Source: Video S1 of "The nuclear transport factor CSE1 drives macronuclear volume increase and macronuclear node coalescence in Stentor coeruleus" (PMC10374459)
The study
The authors ask how Stentor, a cone-shaped single cell up to 1 mm long, controls the shape and size of its macronucleus, which normally looks like a string of connected beads (nodes), each about 30 µm across. They estimate macronuclear volume from flat, two-dimensional outlines traced on brightfield images of gently compressed cells.

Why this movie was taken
It is a control for that volume method, which treats each node as round about the long axis of the nucleus. Live Stentor swim freely, without compression, after staining with the fluorescent DNA dye Hoechst (blue). The authors measured the same node in different frames. Single panel; no clock or scale bar is visible in the frames supplied, and the frame interval is not stated. No gene knockdown is mentioned for this movie; strain and stage are not given.

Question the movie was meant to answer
How do the swimming cells turn relative to the camera, and how does the apparent width of a single node compare between views from different sides?

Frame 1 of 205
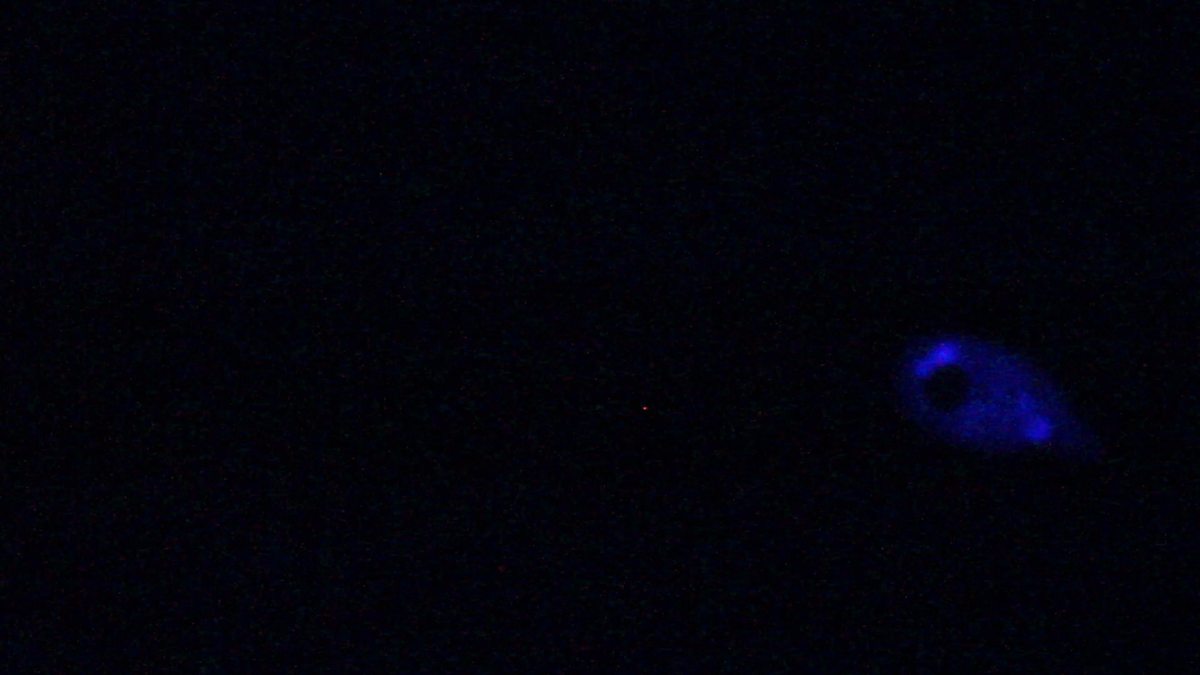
Stentor coeruleus is a single cell that stores its many genome copies in one long macronucleus, a chain of nodes joined by thin links and lying close under the cell cortex. Rows of body cilia drive it through the water, and an oral band of membranelles at the broad front end sweeps in food. Free-swimming Stentor are known to turn about their long axis as they advance, so the camera should view the same node from several sides. If a node is round about the nuclear axis, its width should stay similar as the cell rolls; a flattened node should alternately widen and narrow.

Here one cell is partly extended into a teardrop, neither stretched into a trumpet nor contracted into a ball, with the tapered end presumably its posterior. Hoechst marks DNA in an elongated patch near the broad end, perhaps two adjoining nodes, and in a rounder spot toward the tail. The stretch between them is not resolved, probably because nodes there are out of focus or face away. Fainter signal throughout the cytoplasm may be unbound dye, autofluorescence or out-of-focus nuclear light. The round unstained space beside the anterior patch is probably the contractile vacuole, which normally sits near the front. One frame cannot yet show rotation or swimming direction.

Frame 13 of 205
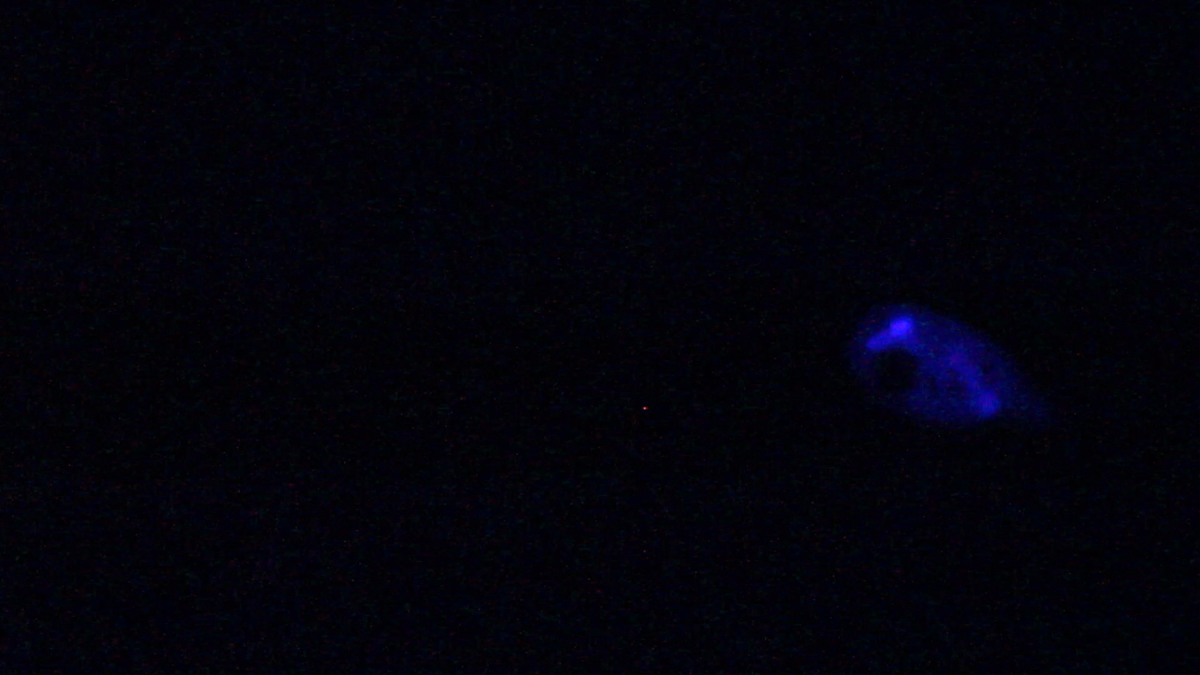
The cell is swimming broad end first, covering roughly a quarter of its length at a fairly steady pace, which supports reading the tapered end as posterior. Beating cilia presumably supply the thrust, though none are resolved.

It also seems to have begun a slow, partial roll about its long axis. The presumed contractile vacuole shifts toward one flank and loses its crisp edge, and the anterior nodes move slightly inward from the opposite flank, while the cell's heading barely changes. The vacuole remains open, with no sign of emptying. Hoechst now marks a faint strand running forward from the posterior spot, so that spot is probably one end of a visible stretch of the nuclear chain. More likely the roll or a focus change exposed these nodes than that the nucleus changed shape.

The anterior patch now separates into a bright, rounded node and a narrower extension. The bright node keeps a similar apparent width, but this small turn tests its roundness only weakly.

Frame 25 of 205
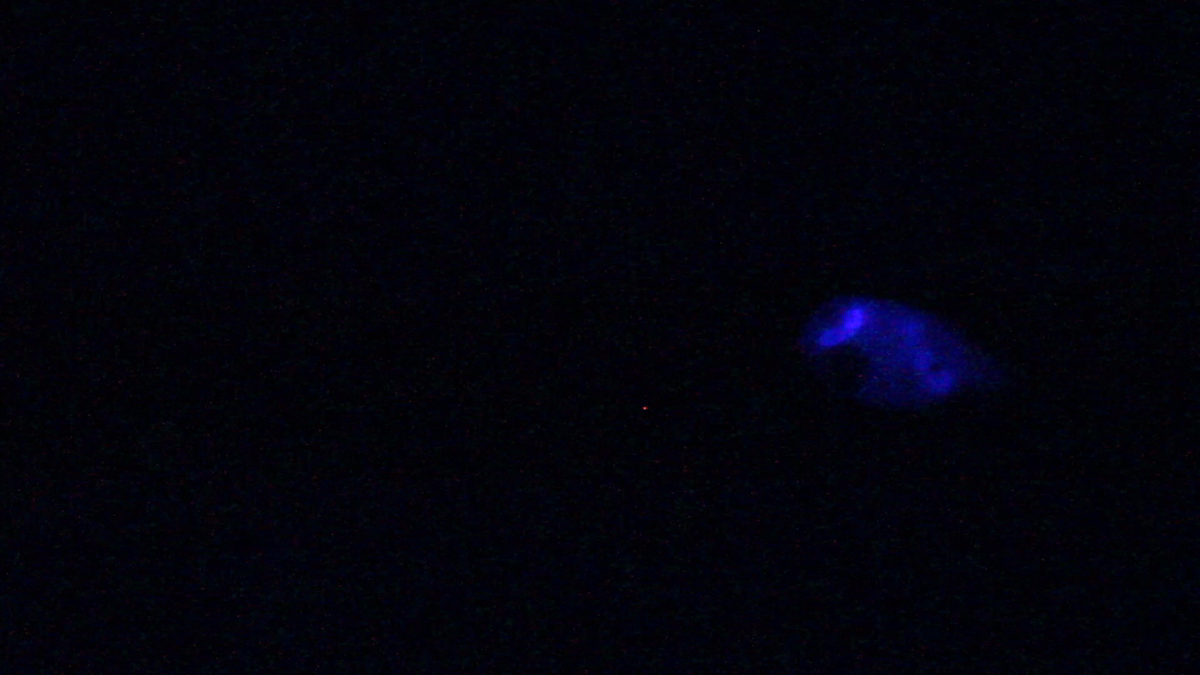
The cell keeps swimming broad end first at about the same pace, and its slow roll continues in the same direction. The presumed contractile vacuole moves from inside the outline to the flank, where it now looks like a notch open to the edge. It stays dark and does not shrink, so emptying is unlikely. If it is the vacuole, it is probably being seen in profile beneath a thin, weakly fluorescent cortex. An oral pouch turned side-on could look similar, so its identity is less certain than before.

The two anterior nodes hold their places relative to each other and tilt slightly together, as expected if the nucleus is carried by the turning cell. The posterior strand now appears as a curved hook around a small dim area, perhaps a bend in the chain or a food vacuole beside it. The brighter anterior node shows no clear widening or narrowing, which fits a round cross-section, but the roll is still only partial and blur limits the comparison.

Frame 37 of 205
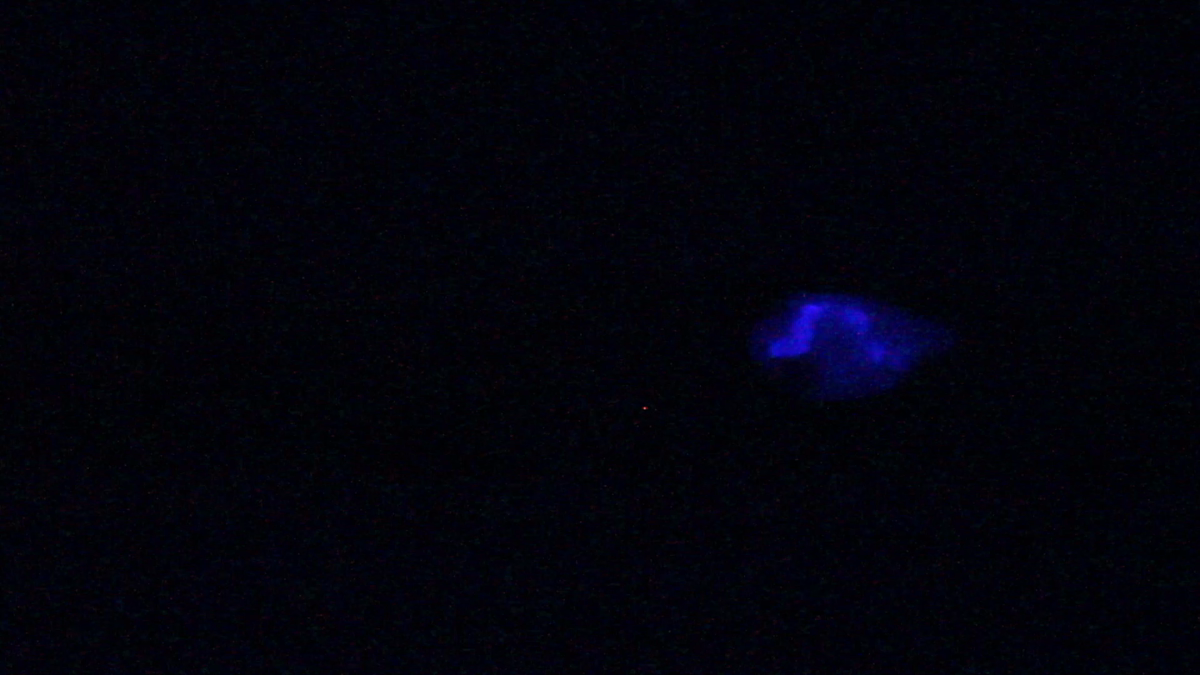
The cell's continuing roll now brings the middle of the macronucleus into view. Hoechst marks an almost continuous arch of nodes from the anterior pair, along the flank opposite the notch, to a node in the rear half. This supports the idea that the earlier gap was a matter of viewing angle or focus. Because the middle nodes brighten gradually, rotation explains them better than nuclear remodelling.

The posterior hook fades. The rear node now visible is its forward part, while the spot nearer the tail has dimmed, probably by turning to the far side or out of focus. The dark notch also shrinks gradually along the front flank. It is probably rotating from view, although slow emptying cannot be excluded if it is the vacuole.

The cell swims on at a similar pace while its body axis swings by about 14°, as on a helical path. The single bright anterior node stretches into an arm with more than one bead, so it was probably several nodes lined up along our line of sight. Its earlier steady width was therefore a weak test of roundness. The opened arm is about as thick as before, which fits a round cross-section, though the node borders are blurred.

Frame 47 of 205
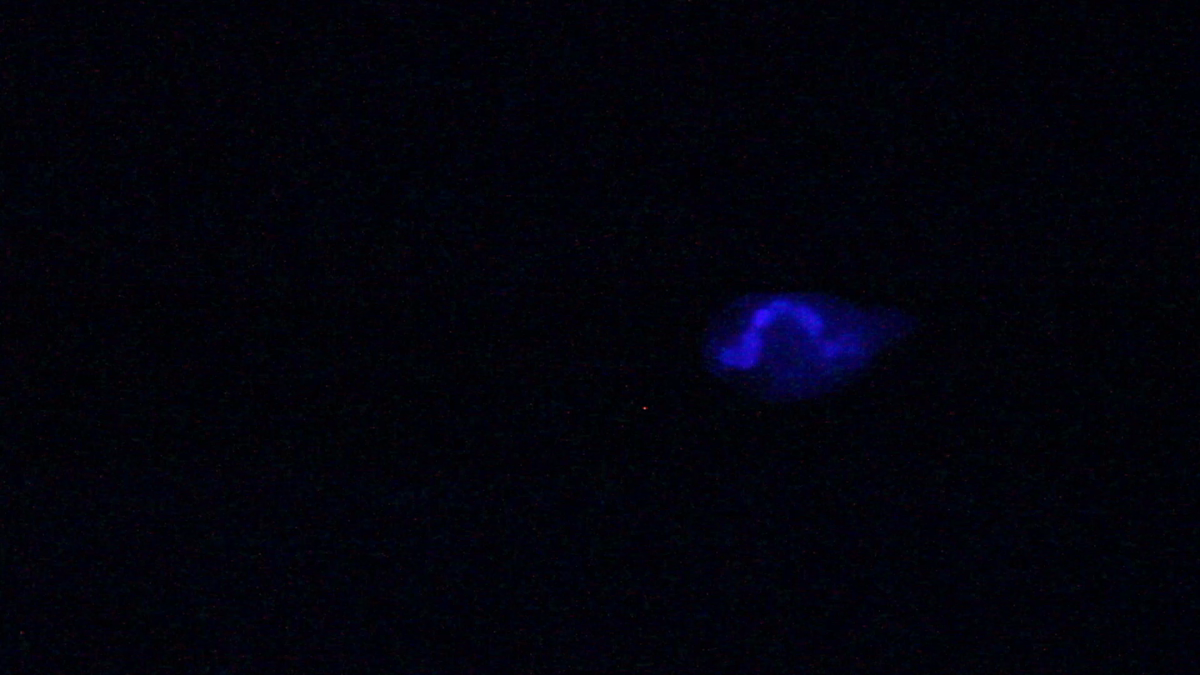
The cell's slow roll now presents much of the macronucleus nearly face-on. The arch sharpens into a chain of beads, with Hoechst-bright nodes separated by shallow constrictions from the front end over the bend and down toward the rear. The middle nodes brighten to nearly match the anterior ones. In the rear the chain holds two nodes: the forward one keeps its place and almost its brightness, while the fainter one nearer the tail smears into a dim streak. Opposite changes along one chain suit nodes moving into and out of focus or to the far side better than nuclear remodelling or a change in DNA content.

The front-flank notch has almost disappeared, leaving a rounded outline. Rotation out of profile probably explains this, but if the notch was the contractile vacuole, emptying remains possible.

The cell advances about a fifth of its length, its axis tilting further the same way, consistent with helical swimming. The anterior arm looks more sharply bent, probably from the new viewing angle, yet its thickness changes little. That again fits roughly round nodes, although blur could hide modest flattening.

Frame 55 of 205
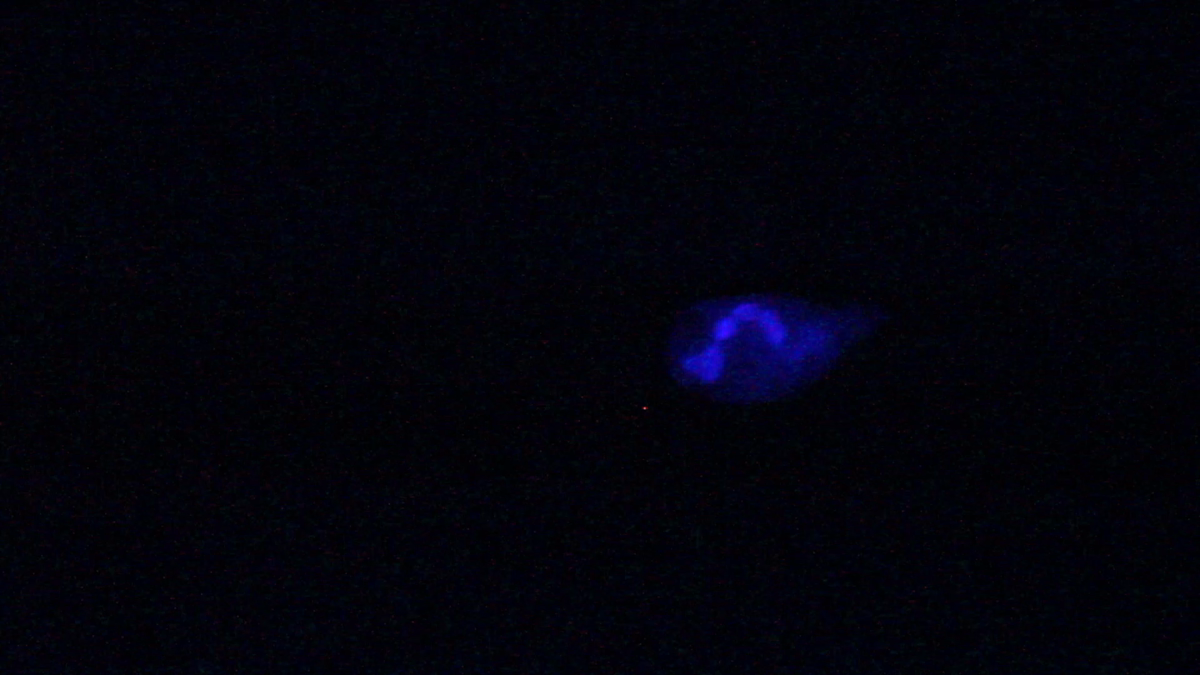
The cell's continuing roll carries the rear of the macronucleus out of clear view while bringing the front half into better separation. The forward rear node now dims and the node nearer the tail remains a haze, so the arch seems to end abruptly at mid-body. The chain is probably still continuous there, with its rear nodes out of focus or deeper in the cell. A real break is unlikely, because the haze remains where the nodes were.

The crest of the arch moves slightly inward from its flank, as expected for nodes carried around with the cortex. A narrow link now separates the anterior pair from a compact, rounded node at the start of the arch. That node, bounded by constrictions, is a better test of roundness than the merged anterior nodes. Its width changes little over this short turn, which fits a round cross-section but cannot exclude modest flattening.

A shallow dim hollow appears near the front end on the flank opposite the vanished notch. It is a second, different cavity, possibly part of the oral pouch; that would leave the contractile vacuole as the better reading of the first. The cell advances about a sixth of its length, keeping its teardrop shape.

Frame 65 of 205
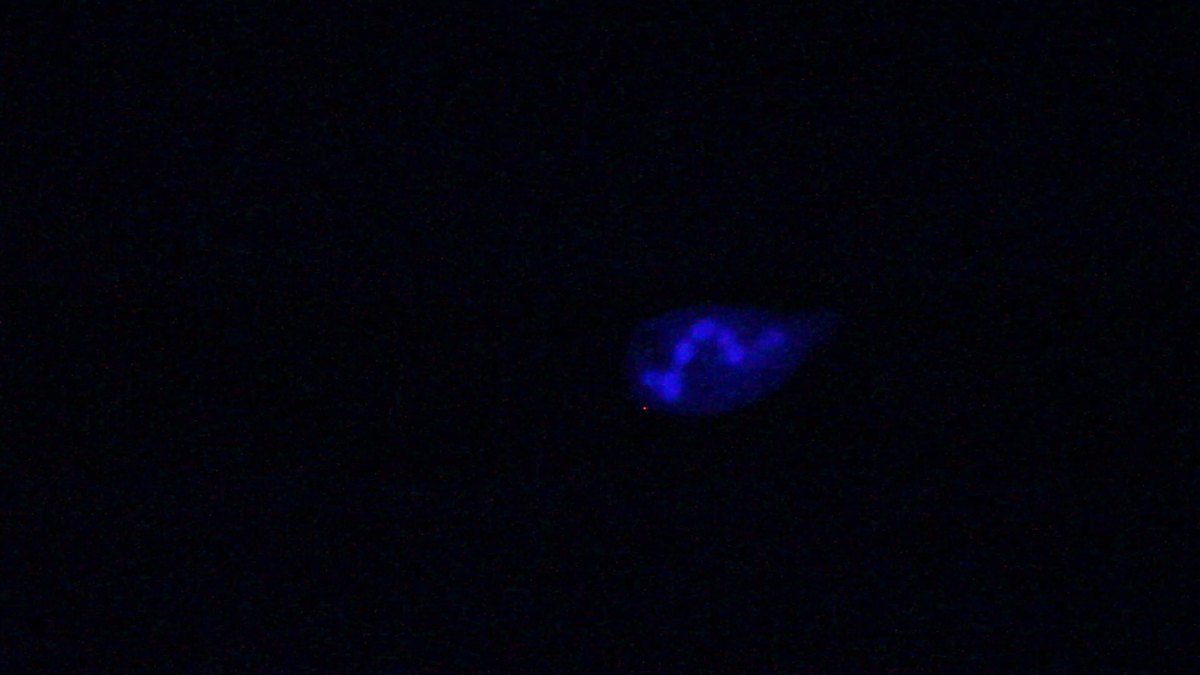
The rear of the macronucleus comes back into view as the cell swims on, showing that the chain continues past mid-body. Hoechst haze behind the arch gathers gradually into a compact node. This node lies about a tenth of a cell length nearer the tail than the one that faded, which survives only as a faint bridge toward the arch, so the returning node is probably the tailmost one seen earlier.

The returning node drifts toward the flank that the arch is leaving. Opposite movements within one rolling cell put the two on opposite sides: if the sharper arch is on the near face, the rear node is crossing the far side. That explains its dimness and blur without any re-condensing of DNA, though a focus change may add to its sharpening.

The arch also resolves into distinct beads with clearer constrictions, and its crest moves further inward from the flank. The compact node behind the anterior pair keeps nearly the same width, again compatible with a round cross-section, although the change in view is small and sharper focus alone could alter its apparent edges.

The cell advances about a fifth of its length, still teardrop-shaped.

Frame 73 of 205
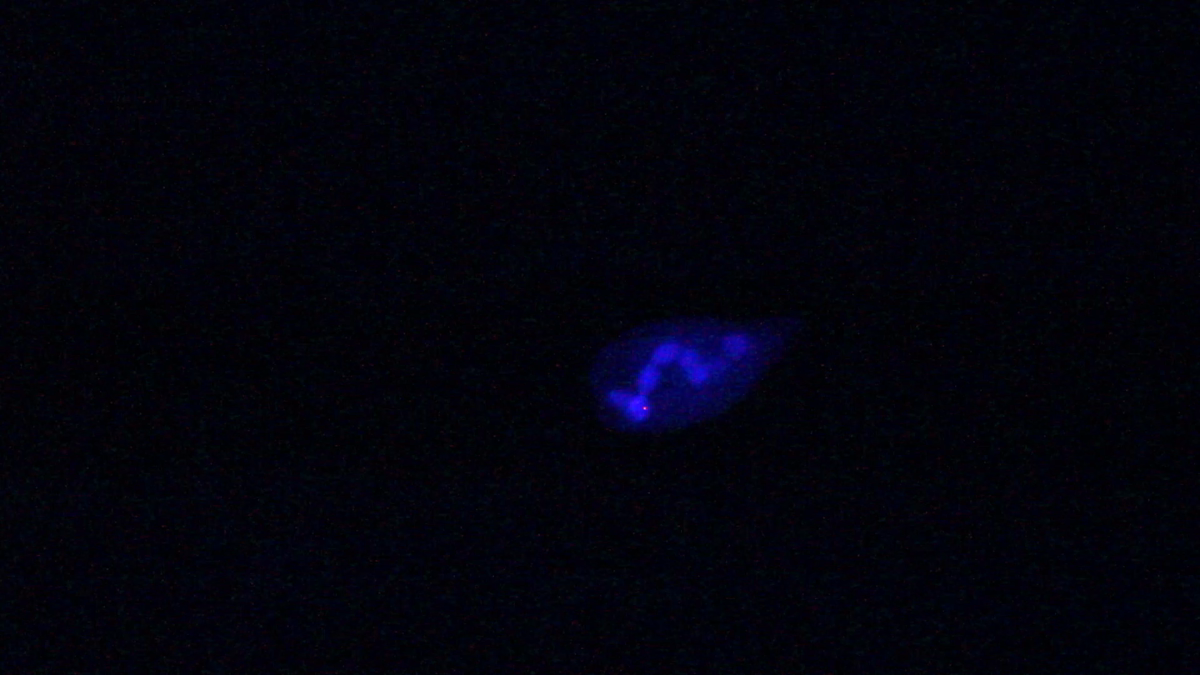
The cell's roll continues in the same direction, carrying the front and middle of the macronucleus together across the visible face. The crest of the arch moves further from the flank it first lay along, while the anterior pair approaches the opposite flank. Because the chain keeps its zigzag order as it moves, rotation with the cortex explains this better than nodes sliding through the cytoplasm.

The rear node keeps moving the other way, closing on the flank that the arch is leaving, at about the same distance from the tail. It is thus probably swinging up the far side toward the edge of the cell, and it changes from a smeared patch into a rounder, Hoechst-bright bead as it comes. Its changing outline should therefore not be read as flattening. Its bridge to the arch remains faint, probably a thin or defocused link.

The compact node behind the anterior pair keeps a similar width, again compatible with roundness, but the turn since the last note is small. The cell advances nearly a fifth of its length, still teardrop-shaped. The tiny point now over the anterior node is a fixed camera pixel, not nuclear structure.

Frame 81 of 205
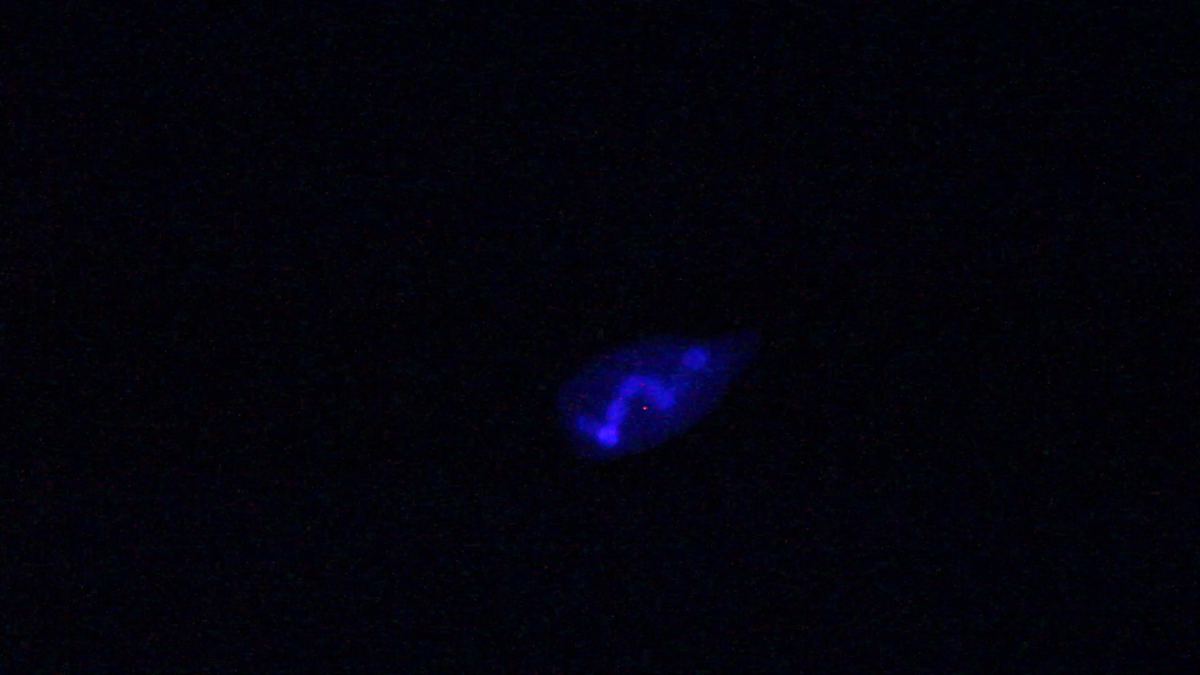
The cell keeps rolling the same way, carrying the front of the macronucleus closer to profile along the flank it is approaching. The crest of the arch moves a little further inward from the opposite flank, while the anterior extension dims and blurs. That extension is probably turning to the far side or out of focus, since the rest of the chain keeps its order.

The anterior node grows brighter and its saturated core spreads, as expected if light from nodes lined up in profile adds together. Saturation makes its edges unreliable, so neither its width nor its compact look can be used for or against roundness here. The arch's constrictions also soften, making the compact node behind the anterior pair harder to measure. The isolated rear node stays round and similar in width, making it the cleaner test, although the turn is small.

The link from rear node to arch becomes nearly invisible, probably through defocus rather than breakage. The cell advances about a fifth of its length as its axis tilts another 6°, consistent with helical swimming.

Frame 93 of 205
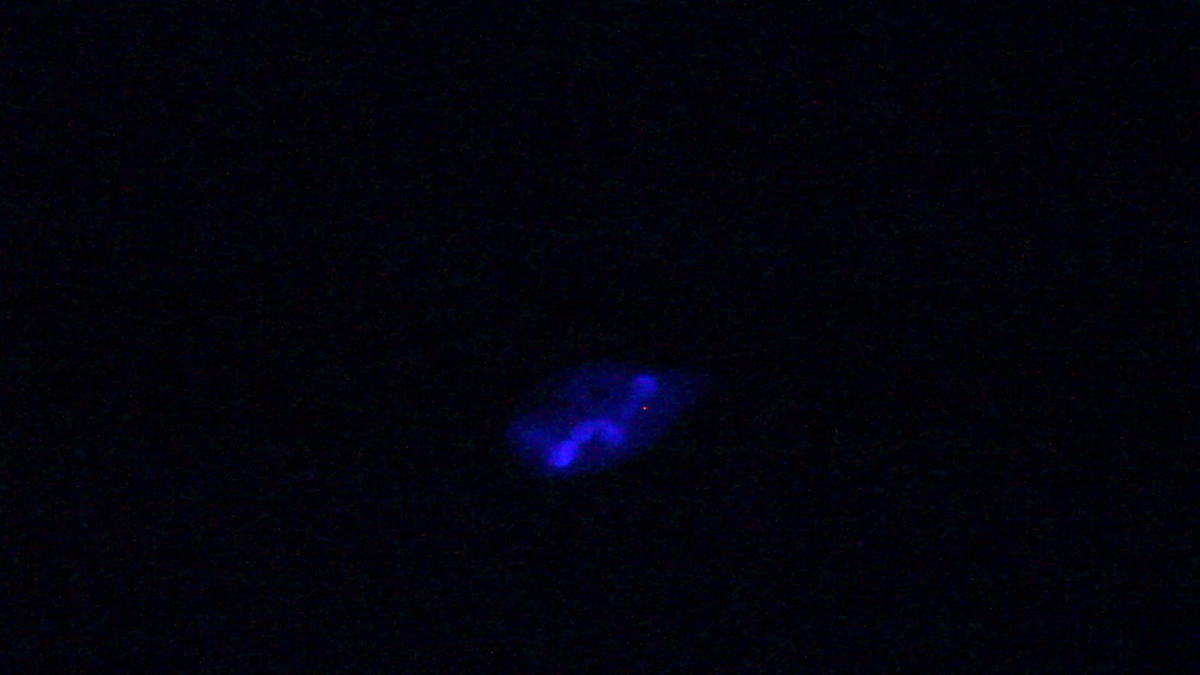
The cell's roll now turns the front half of the macronucleus toward profile. The crest of the arch moves toward the flank where the bright anterior node already lies, so the arm between them looks shorter and the arch flatter. Each step is small and the order of nodes is kept, so foreshortening explains this better than contraction of the nucleus.

The anterior extension fades into haze at the front end, supporting the view that it is turning out of focus or away. A faint Hoechst strand meanwhile reappears in front of the rear node, leading toward the arch. This strengthens the case that the link was never broken.

The bright node now runs into its neighbour along the shortened arm, so its length is unreliable, but the arm's thickness changes little. The rear node also keeps a similar width as its outline merges with the strand. Both fit round cross-sections, within the limits of blur.

The cell advances about a quarter of its length. Its axis, which had swung about 50° one way since early in the movie, now turns back. A reversal after about half a roll is what a helical path seen from the side should show.

